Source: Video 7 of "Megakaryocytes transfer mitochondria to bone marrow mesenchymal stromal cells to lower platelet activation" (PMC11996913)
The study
The authors co-culture megakaryocytes (MKs, the cells that make platelets) with bone marrow mesenchymal stromal cells (MSCs), and ask whether mitochondria pass between them and whether connexin 43 (Cx43) gap junctions, sickle cell disease or heme matter.

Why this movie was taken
It is one of a set of live co-cultures with differently treated MSCs. Human cord blood-derived MKs were pre-labelled with the mitochondrial dye Mito Live Orange, then added to unlabelled human MSCs. By its file caption, the MSCs are from a healthy donor, pre-treated for 8 h with 100 µM Gap19, a Cx43 inhibitor. This is unsure: the legend gives 201 intervals for that movie, but this file has 251 frames, the count given for the movies with MSCs from a sickle cell patient or hemin-treated MSCs. One panel; magenta is presumably the mitochondrial dye. Confocal, one frame every 30 s, printed clock 00:00:00 to 02:05:00. Scale bar 10 µm.

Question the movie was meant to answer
Where is the mitochondrial label over time, and does any of it move between MKs and MSCs under this condition?

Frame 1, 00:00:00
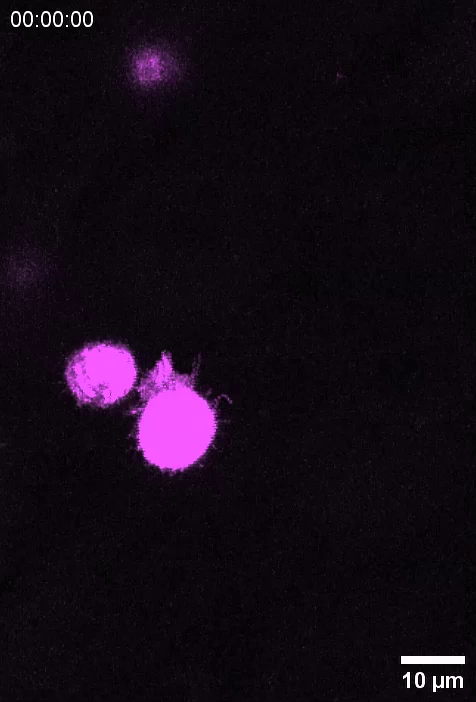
Megakaryocytes mature in bone marrow against stromal cells, and mitochondria can pass between marrow cells through direct contacts, thin membrane tubes or shed vesicles. Connexin 43 supports such transfer in other systems, by gap-junction coupling or by helping cells dock. Here only the megakaryocytes carried mitochondrial dye at the start, so dye appearing in the unlabelled MSCs would point to export of dye or mitochondria from the megakaryocytes, while MSC mitochondria moving the other way would go unseen. The treatment is in doubt: the same cells, at the same clock times, also appear in the paper's hemin movie (Supplemental Video 6). The two files are overlapping crops of one co-culture, so at least one caption is wrong, and the frame count favours hemin. Gap19, if used, mainly blocks Cx43 hemichannels and spared gap-junction coupling in astrocytes (PMC4204617).

At the start, the megakaryocytes hold nearly all the label. Two lie side by side, about 11 and 13 µm across, modest for megakaryocytes but usual for cord blood-derived ones. The larger is saturated, hiding its mitochondrial network; the smaller has dimmer patches, perhaps where the nucleus or other organelles exclude dye. The larger cell extends a ruffled, lamella-like protrusion beside its neighbour and several fine, filopodium-like threads, so it is probably probing its surroundings. Two fainter labelled cells probably lie out of focus. No MSC outline is visible, so MSC contact cannot be judged, and no transfer is evident yet.

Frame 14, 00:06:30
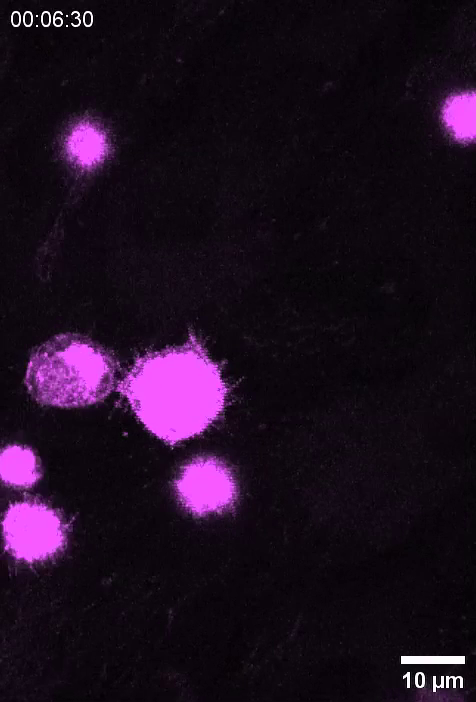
The megakaryocytes are probably settling and beginning to attach. The larger one loses its one-sided ruffle within about two minutes, its body shifts some 5 µm toward that side, and fine, filopodium-like threads then project around most of its edge. Actin-driven probing would fit. Both original cells broaden, to about 14 and 15 µm, consistent with spreading, though a focus change could contribute.

The smaller cell's dye becomes uneven: a bright lobe faces its neighbour, while a granular region and thin rim show on the other side. Its mitochondria may be clustering beside the nucleus, or flattening may be revealing an existing arrangement. Threads reach between the pair, but no cargo is seen crossing. Other labelled megakaryocytes come and go, probably still loosely attached.

From about 4:30, faint streaks and an elongated trace below the upper cell emerge, perhaps from MSCs. Leaked dye, autofluorescence or refocusing could explain them, so they do not establish mitochondrial transfer.

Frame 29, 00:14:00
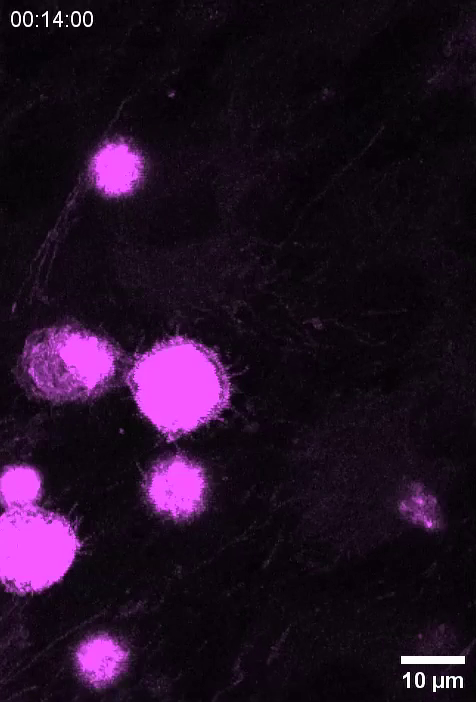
The megakaryocytes keep their label while they settle, spread and probe. A third megakaryocyte lands below the pair, partly beyond the field edge, and by about 10:00 it is held there as a saturated cell some 14–15 µm across with fine threads and a smaller labelled partner pressed against it. The larger original cell now shows a dimmer rim and short threads around its saturated body, consistent with a thin, actin-rich margin that organelles mostly do not enter. The smaller one keeps its bright lobe facing that neighbour while its granular side stays dim, so this polarity is stable and not a passing focus effect. The small cell below the pair shifts about 5 µm and threads bridge the gap to the larger cell, but no cargo visibly crosses. Its fading and recovery suggest it is still bobbing, loosely attached.

Aligned strands and faint, broad patches sharpen across the background, probably revealing the MSC layer. The upper cell moves about 6 µm while its elongated trace stays put and now runs past it, so the trace probably belongs to an MSC. Faint signal this widespread fits leaked dye, autofluorescence or refocusing better than local mitochondrial transfer. A dim, patchy body drifts in from outside the field, perhaps a fragment or part of a cell, not dye handed over there.

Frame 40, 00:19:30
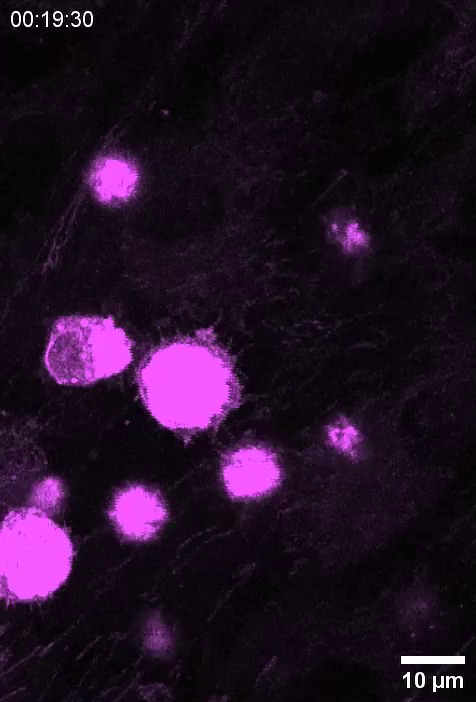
The labelled cells now divide into anchored and mobile ones. The two original megakaryocytes and the lower one stay within a few micrometres of their places, while two smaller round cells, about 9 µm across, change position. The one that had threads reaching toward the larger megakaryocyte first moves away and then jumps about 11 µm sideways in a single half-minute near 15:30, after which it barely travels. In the same half-minute the other, coming up from below, jumps about 7 µm; it covers some 24 µm in all. Steps this sudden, in round cells with no lasting front or rear, suggest loosely attached cells pushed by local currents or rolling, not steady crawling. The second cell does show a dim tongue around 17:00, so some probing is possible.

The larger megakaryocyte puts out a broad side lamella near 16:00, replaced by threads within a minute. The smaller one rounds up at about 14 µm, so its spreading pauses. Its dim side becomes a smooth, rimmed compartment, probably nucleus or a vacuole, with the bright lobe still facing its neighbour.

Two dim bodies with bright puncta, one newly in view, appear away from the megakaryocytes. At least one moves, so they are probably small cells or fragments, not dye delivered into MSCs. No transfer is evident.

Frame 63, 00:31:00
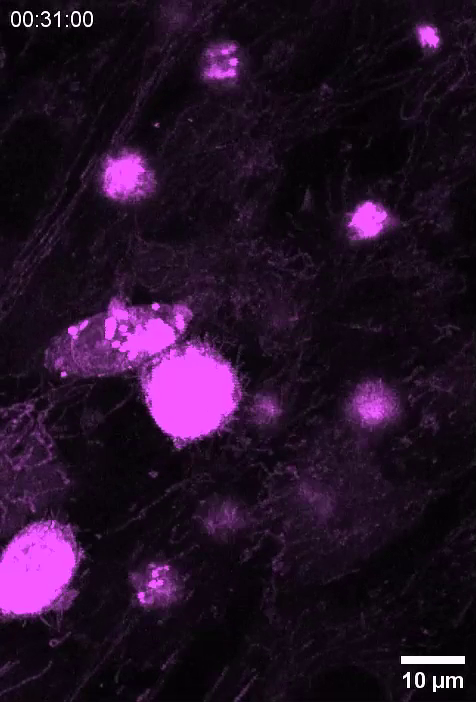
The smaller original megakaryocyte switches from rounding up to spreading. It lengthens from about 13 to 22 µm between 21:30 and 31:00 and presses its bright lobe against the larger cell, whose size hardly changes. Its dim side flattens into a broad granular sheet, and discrete bright bodies 1–2 µm across separate from the lobe along one edge. These could be clustered or swollen mitochondria, or dye-filled vesicles; none visibly leaves the cell.

One small labelled cell stretches to about 13 µm with a tapered end and travels some 25 µm in 9.5 minutes, which supports amoeboid crawling. It is probably one of the earlier dim, punctate bodies, so those are likelier to be motile cells than fragments. Around 25:00 the larger megakaryocyte points a thread at another small cell, which then moves off, with no cargo seen crossing.

Curly, tubule-like threads sharpen in the presumed MSC layer, most clearly near the lower megakaryocyte. They resemble MSC mitochondria, but similar faint threads appear widely, so leaked dye or refocusing remains likelier than local transfer.

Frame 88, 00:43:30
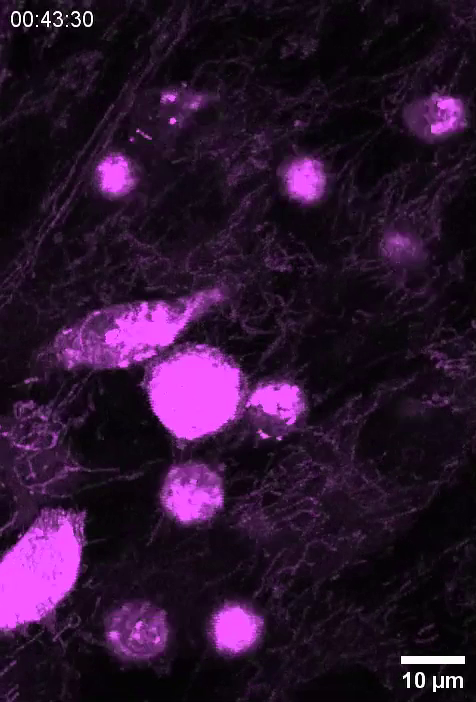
The smaller original megakaryocyte is polarising. It first raises a dye-filled, spike-like process from its free side at about 31:30, 6–8 µm long by 34:00–35:30, and draws it back by 37:30, leaving nothing visible behind. It then stretches, from about 22 to 28 µm overall, as one end tapers into a blunt arm while its bulk stays against the larger cell. Its distinct bright bodies give way to a patchy, dye-rich mass extending toward the arm, as if organelles are redistributing along the new axis. Short-lived spikes and an unbeaded arm suit matrix probing or migration better than a proplatelet. The lower megakaryocyte loses a trailing process and builds a broad, fringed front at the opposite side.

A small cell brightens beside the larger megakaryocyte within a few minutes and stays there. It already carried dye, so settling into focus explains this better than receiving mitochondria. Another ends just below, with faint threads reaching toward it; no cargo visibly crosses.

Curly, branching tubules now sharpen across the background, strengthening the case for MSC mitochondria. Their presence far from megakaryocytes still favours leaked dye or refocusing over local transfer.

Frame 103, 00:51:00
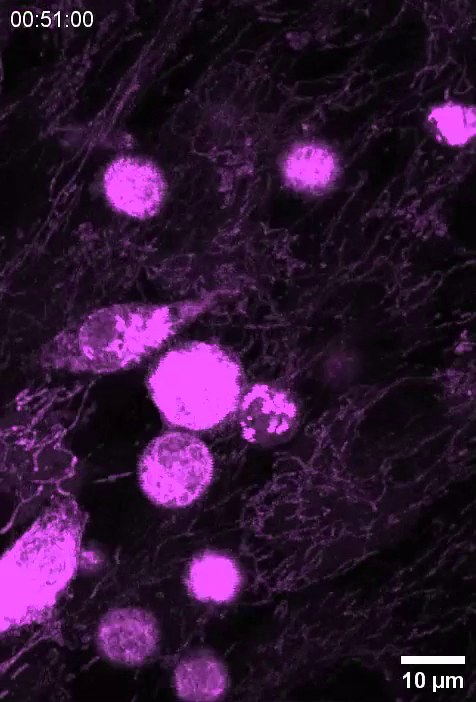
The megakaryocytes are clustering around the larger original cell, which could reflect adhesion, though what drives it is unknown. The small cell below it closes the gap between 45:00 and 47:00, after a short thread bridges them, and widens from about 10 to 11.5 µm. Its granular dye was already inside, and no cargo visibly crosses. Beside them, another small cell's label resolves into 1–2 µm bodies around a dim compartment, probably mitochondrial clusters beside the nucleus.

The upper megakaryocyte meets a dim body carrying bright puncta, a small cell or fragment that appears next to it. At 44:30 the megakaryocyte turns irregular and points a short knob toward it; by 48:00 the two abut, and the body then fades to a diffuse haze by 51:00. It may simply leave focus, so neither engulfment nor transfer can be claimed.

The polarised original megakaryocyte reaches about 31 µm as its arm thins. Its rounded dim compartment, probably nucleus, stays at the broad end, with dye-rich organelles on the arm side. The arm is still unbeaded.

The lower megakaryocyte exchanges its fringed front for a tapered, granular one pointing toward unusually bright MSC tubules, which makes local transfer worth watching there. A punctate body about 4–5 µm across appears at its flank by 50:00 and soon dims: bleb, shed vesicle or passing fragment, origin unseen.

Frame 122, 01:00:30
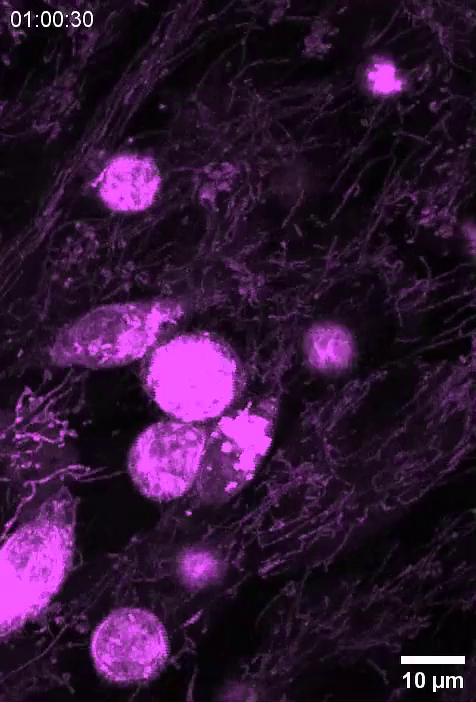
The cluster around the larger original megakaryocyte is tightening. The small cell carrying distinct bright bodies spreads, mostly after 56:00, from about 9 to 20 µm long, wedging between that megakaryocyte and the cell below. The lower cell flattens where they touch, consistent with adhesion or pushing. The spreading cell's bright bodies gather on its free side while its dim compartment, probably nucleus, faces the neighbour; the dye is rearranging inside one cell, with no visible handover.

The polarised original megakaryocyte gradually withdraws its arm and shortens from about 31 to 21 µm, which weakens the proplatelet reading and favours reversible probing. A small cell nearer the upper edge of the co-culture fades from view, while others brighten and dim, as loosely attached cells changing depth would.

Rods about 3 µm long appear between the cells, one first touching the lower clustered cell near 54:00, another thread nearly reaching it from MSC tubules by 1:00:30. They are probably MSC mitochondria, but neither their origin nor transfer can be established.

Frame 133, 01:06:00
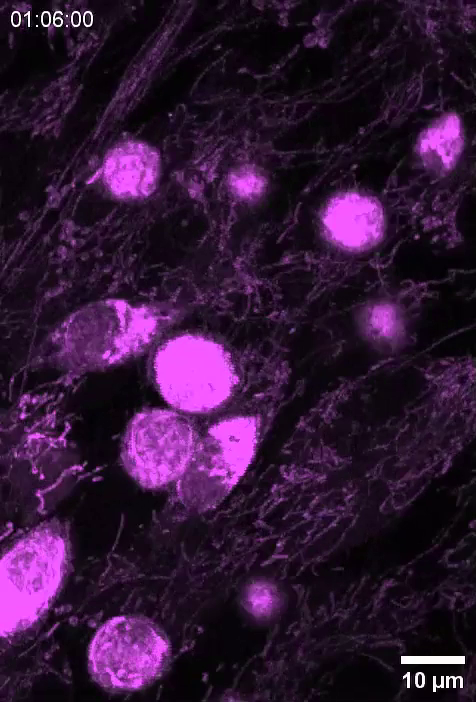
The MSC beside the cluster makes and loses a first thread contact. A thin labelled thread, probably mitochondria inside an MSC process, spans the dark gap to the lower clustered megakaryocyte from about 1:01:30 to 1:02:30, is pulling back by 1:03, and ends about 3 µm short at 1:06. No cargo is seen crossing, and overlap at different depths would look the same. The lower megakaryocyte meanwhile withdraws its taper by about 4 µm from the bright MSC tubules.

In the cluster, the cell touched by the thread draws out into a teardrop against the larger megakaryocyte at about 1:02:30–1:05, then rounds up again. The wedged cell's bright bodies merge visually into one cap on its free side, probably mitochondria packing together. The polarised original megakaryocyte stays near 21 µm, its organelles again crowded on the arm side.

Loosely attached megakaryocytes keep moving over the MSC layer. A dim, out-of-focus cell moves some 10 µm in one minute, stops near 1:03 and brightens to saturation by about 1:05, well away from other megakaryocytes; a labelled cell descending into focus fits better than dye uptake. The cell nearest the upper edge travels about 14 µm net and opens into a dye-rich cap beside a dim compartment, probably nucleus. The compartment changes side as the cell moves, so it may be tumbling as well as crawling.

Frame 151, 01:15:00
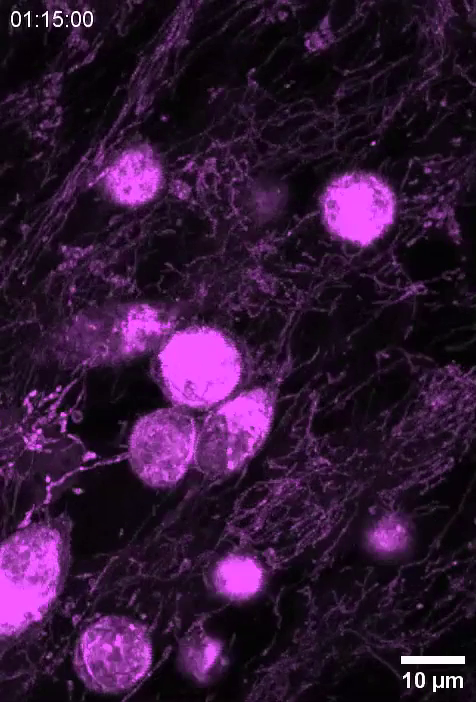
The MSC rebuilds its contact, this time for longer. A rod of bright signal about 6–7 µm long, probably a mitochondrion in a thin MSC process, reaches the edge of the lower clustered megakaryocyte by 1:07:30–1:08 and separates from the tubules behind it. It then looks shorter, about 4 µm at 1:09 and only some 2.5 µm at 1:10, still against the megakaryocyte and cut off from the MSC network by a gap of nearly 4 µm. This is where MSC-to-megakaryocyte delivery would look most plausible. Fission, retraction, or one end tilting out of plane or under the cell would look the same, and the dye already in the megakaryocyte would hide any arrival. By 1:10:30 a continuous thread spans the gap again and persists to 1:15, straightening as though under tension, while another branch nears the lower megakaryocyte. This could be a docking site or tunnelling nanotube. Even if Gap19 was present, contact would not show that Cx43 is dispensable.

Within the cluster, the wedged cell rounds up slightly and its organelle cap loosens into granules beside the probable nucleus. A distinct boundary separates it from its neighbour, arguing against fusion. The polarised original megakaryocyte blurs, probably from changing depth, while small labelled cells keep entering and leaving view.

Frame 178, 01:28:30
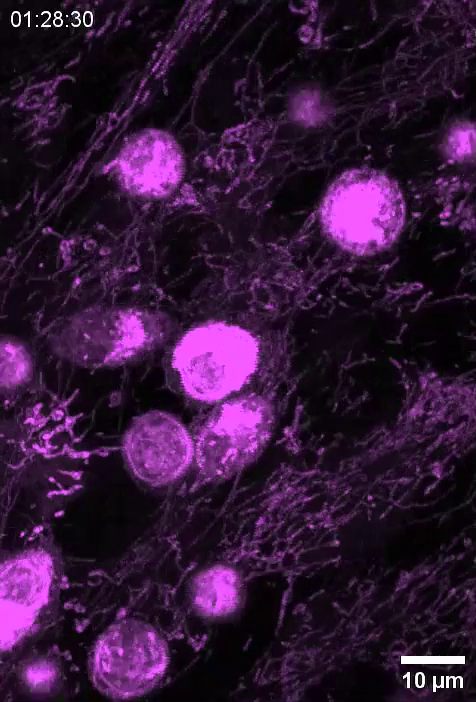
The MSC contact proves to be dynamic. Its mitochondria-rich thread loses its hold on the lower clustered megakaryocyte by 1:17, breaks into separate rods, and stops several micrometres short at 1:19:30. A faint thread spans the gap again by 1:24, and brighter segments reach the cell edge by 1:26 and remain at 1:28:30. MSC mitochondria probably shuttle along a thin process that may have stayed in place undyed, though renewed extension or changing depth could also explain this. The nearby tubules now include short rods and rings, consistent with fission, perhaps from light stress. The megakaryocyte gains no discrete bright body at the contact, so transfer remains unproven.

The larger original megakaryocyte reveals a round, dim compartment about 6 µm across, probably nucleus, as its saturated dye becomes a crescent. The isolated cell that settled earlier widens from about 11.5 to 13.5 µm and gains a dimmer granular rim, consistent with spreading. The wedged cell's organelles disperse along its free edge.

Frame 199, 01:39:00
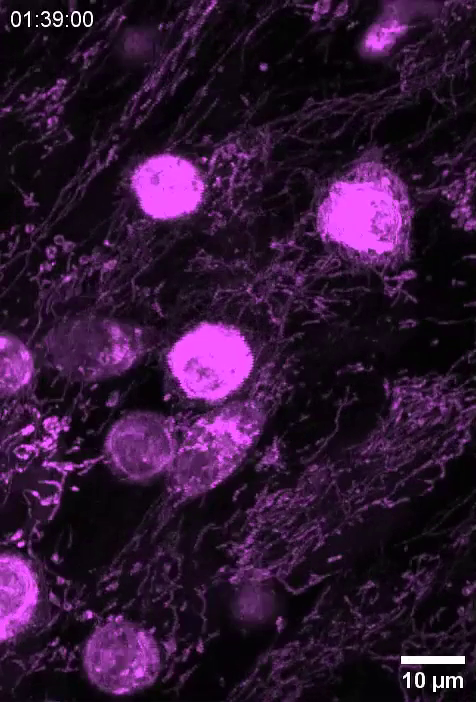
The MSC contact flickers on a scale of a minute or less, and the lower clustered megakaryocyte helps renew it by moving toward it. Bright MSC mitochondria touch its edge at 1:30, break into pieces by 1:31, bridge thinly at 1:32, part again at 1:32:30, reach it at 1:33, and do so again from about 1:36. The megakaryocyte shifts nearly 3 µm that way while keeping its round shape, so crawling or a pull from its neighbours could help close the gap. At 1:33 a bright body about 1 by 2 µm appears in its rim beside the thread tip, and another sits in its rim farther round until 1:35:30. That is where uptake would show, but a bright band already lay in that rim and no body is followed across, so its own mitochondria moving into view explain this equally well.

The wedged cell's organelle cap loosens into granules across more of its body. The polarised original megakaryocyte shortens to about 15 µm and its dye dims, more likely from bleaching or changing depth than export.

The upper megakaryocyte slides about 4 µm over a granular, labelled patch, probably MSC mitochondria, until the two can no longer be told apart; overlap is likelier than engulfment. It then withdraws its short process, rounds up and turns saturated by 1:38:30, perhaps by contracting or settling into focus. The isolated megakaryocyte spreads a broad granular margin.

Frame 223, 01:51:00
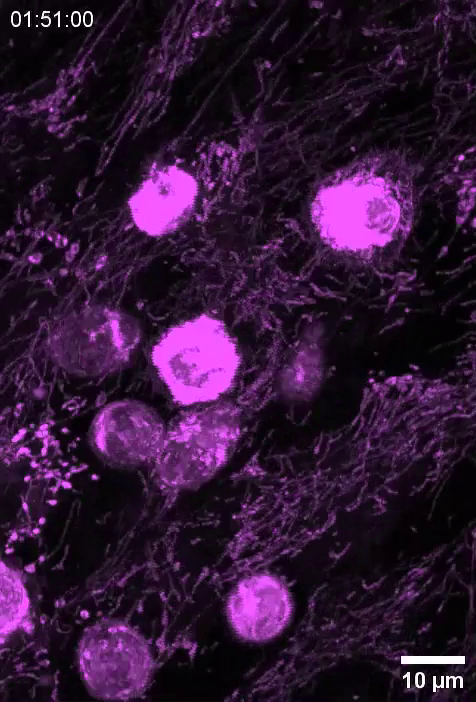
The MSC beside the cluster loses its mitochondrial contact as its network fragments. Branches still reach the lower clustered megakaryocyte at 1:45 and 1:47, retract by 1:49, and by 1:51 are mostly separate rods and round bodies several micrometres short, even though the megakaryocyte has shifted about 2–3 µm toward them. Fission with swelling would fit. Neighbouring MSC networks stay thread-like, so this is a local response; extra light damage in this brightly dyed cell is possible.

The megakaryocyte's dye meanwhile gathers into a crescent on the side facing the MSC, clearest from 1:49. A faint curved band was already inside it and nothing is seen entering, so its own organelles have probably repacked, although uptake of small amounts cannot be excluded.

Near the lower megakaryocyte, a blurred labelled cell sharpens by 1:41, then stays, broadening from about 8 to 10.5 µm, as a settling cell would. Another near the upper edge repeatedly enters and leaves view, still weakly attached.

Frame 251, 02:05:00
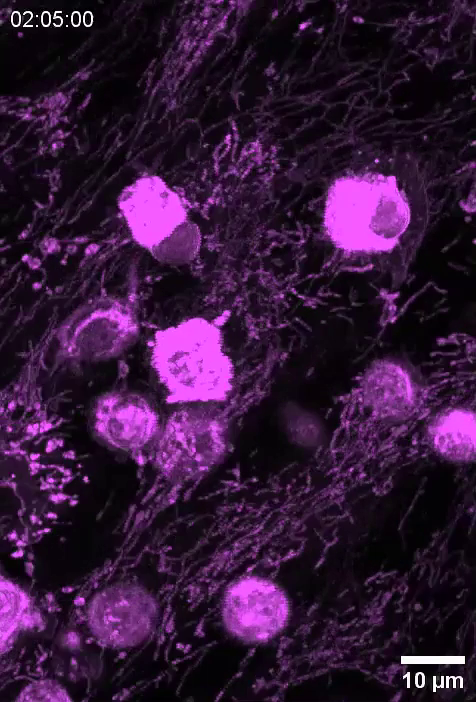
The upper megakaryocyte pushes out a large bleb. A dim cap some 4–5 µm wide forms on its flank at about 1:52:30–1:55:30 and fills again by 1:58. Then a rimmed, dye-poor dome rises at the same flank, about 4–5 µm wide at 1:59:30 and 7 µm by 2:01, and holds to 2:05. Pressure probably drives cytoplasm through a weakened actin cortex while most mitochondria stay behind. In other cells blebs usually retract within a minute or two, so a dome that persists also suggests a bulging nucleus or early injury, perhaps from light.

The lower clustered megakaryocyte sends a new dye-filled stalk toward a bundle of MSC tubules beneath it. The stalk appears by about 1:55, its thin end joins the bundle at 2:01:30–2:02:30, and only a short knob remains clear at 2:05. This is a possible route for megakaryocyte-to-MSC export, but no discrete body is seen leaving along it. On its other side, a thread from the bright MSC reaches its edge only briefly near 1:54; that MSC's mitochondria lengthen into rods by 1:58, then look shorter and rounder.

The larger original megakaryocyte becomes angular and extends a dye-filled, knobbed process about 3 µm long, but releases nothing visible. In the polarised cell beside it, dye gathers into a curved band around a probable nucleus. Across two hours, cells touch and rearrange organelles, but no mitochondrial handover is resolved. MSC labelling fits transfer of dye better, so this movie alone cannot judge Cx43's role.

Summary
Megakaryocytes settle onto an MSC layer, probe it, adhere and rearrange organelles. At 00:00:00 nearly all the mitochondrial dye is in the megakaryocytes. By 00:19:30 some are anchored while smaller, loosely attached labelled cells still shift, and faint MSC strands appear. One original megakaryocyte raises and withdraws a spike (00:31:30–00:37:30), lengthens to about 31 µm by 00:51:00, then shortens, so it was probably probing rather than making a proplatelet. Others cluster around the larger original cell by 01:00:30, when thread-like networks, probably MSC mitochondria, are visible across the field.

From about 01:01 to 01:47, mitochondria in a neighbouring MSC repeatedly reach the edge of a clustered megakaryocyte and withdraw. Those mitochondria are mostly short or rounded by 01:51:00; they lengthen briefly, then look rounded again by 02:05:00, while nearby networks stay thread-like. After 01:54 the same megakaryocyte extends a dye-filled stalk to another MSC bundle. Late on, the upper megakaryocyte forms a dye-poor dome about 7 µm wide by 02:01. The MSCs thus become visibly labelled, but no mitochondrion is resolved crossing between cells.

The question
Partly. The movie shows clearly where the label is: in megakaryocytes at 00:00:00, then also in tubular networks, presumably in MSCs, faintly by 00:19:30 and plainly at 01:00:30, 01:28:30 and 02:05:00. The MSC background rises gradually until about 01:05, then levels off. Whether mitochondria moved is not answered. MSC signal appears far from any visible megakaryocyte and fills whole networks, which fits dye spreading and staining resident mitochondria better than local delivery. The paper's healthy-donor movie, which has side views, shows the MSC layer brightening under the megakaryocytes too, so refocusing is not needed and the pattern is not special to this treatment. Elsewhere, mitochondrial dyes pass between cells without mitochondria, through contacts (PMC10917768) or conditioned medium (PMC13030966). Contacts near 01:02, 01:10, 01:33 and 02:02 show no cargo followed across, but transfer of small amounts, or outside this plane, remains possible. MSC-to-megakaryocyte transfer cannot be separated from the dye already there.

The condition is also unsettled. The same cells at the same times appear in Supplemental Video 6, captioned as hemin-treated MSCs, so the two files are overlapping crops of one co-culture and at least one caption is wrong. The frame count favours hemin. Comparing these two files cannot test Cx43.

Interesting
1. MSC mitochondria repeatedly approach one megakaryocyte (01:01–01:47). Near 01:10 a short piece lies against it, cut off from the MSC network, and at 01:33 a bright body shows in its rim. These are the best candidates for MSC-to-megakaryocyte delivery; the stalk after 01:54 is a candidate for the reverse. I am confident of the approaches, but not of membrane contact or passage. Membrane and actin labels in three dimensions, with genetically encoded mitochondrial tags of different colours in each cell type, would test contact and direction.

2. Mitochondria shorten and swell in that unusually bright MSC (01:51:00 and 02:05:00), widening from about 0.7 to 1 µm, but not in its neighbours. This could be stress (including hemin, if that caption applies), a response to contact or light damage. The shape change is fairly certain, its cause is not. Lower light, MSC-only cultures, and membrane-potential and DRP1 measurements would help separate these.

3. The upper megakaryocyte forms a dye-poor dome that persists from about 01:59:30, while another encloses a rimmed, dim compartment about 6 µm wide (02:05:00). These could be a bleb and a nucleus or vacuole, or early injury. I am sure of the shapes, unsure of their identity. DNA, membrane and viability dyes, plus myosin inhibition, would distinguish them.

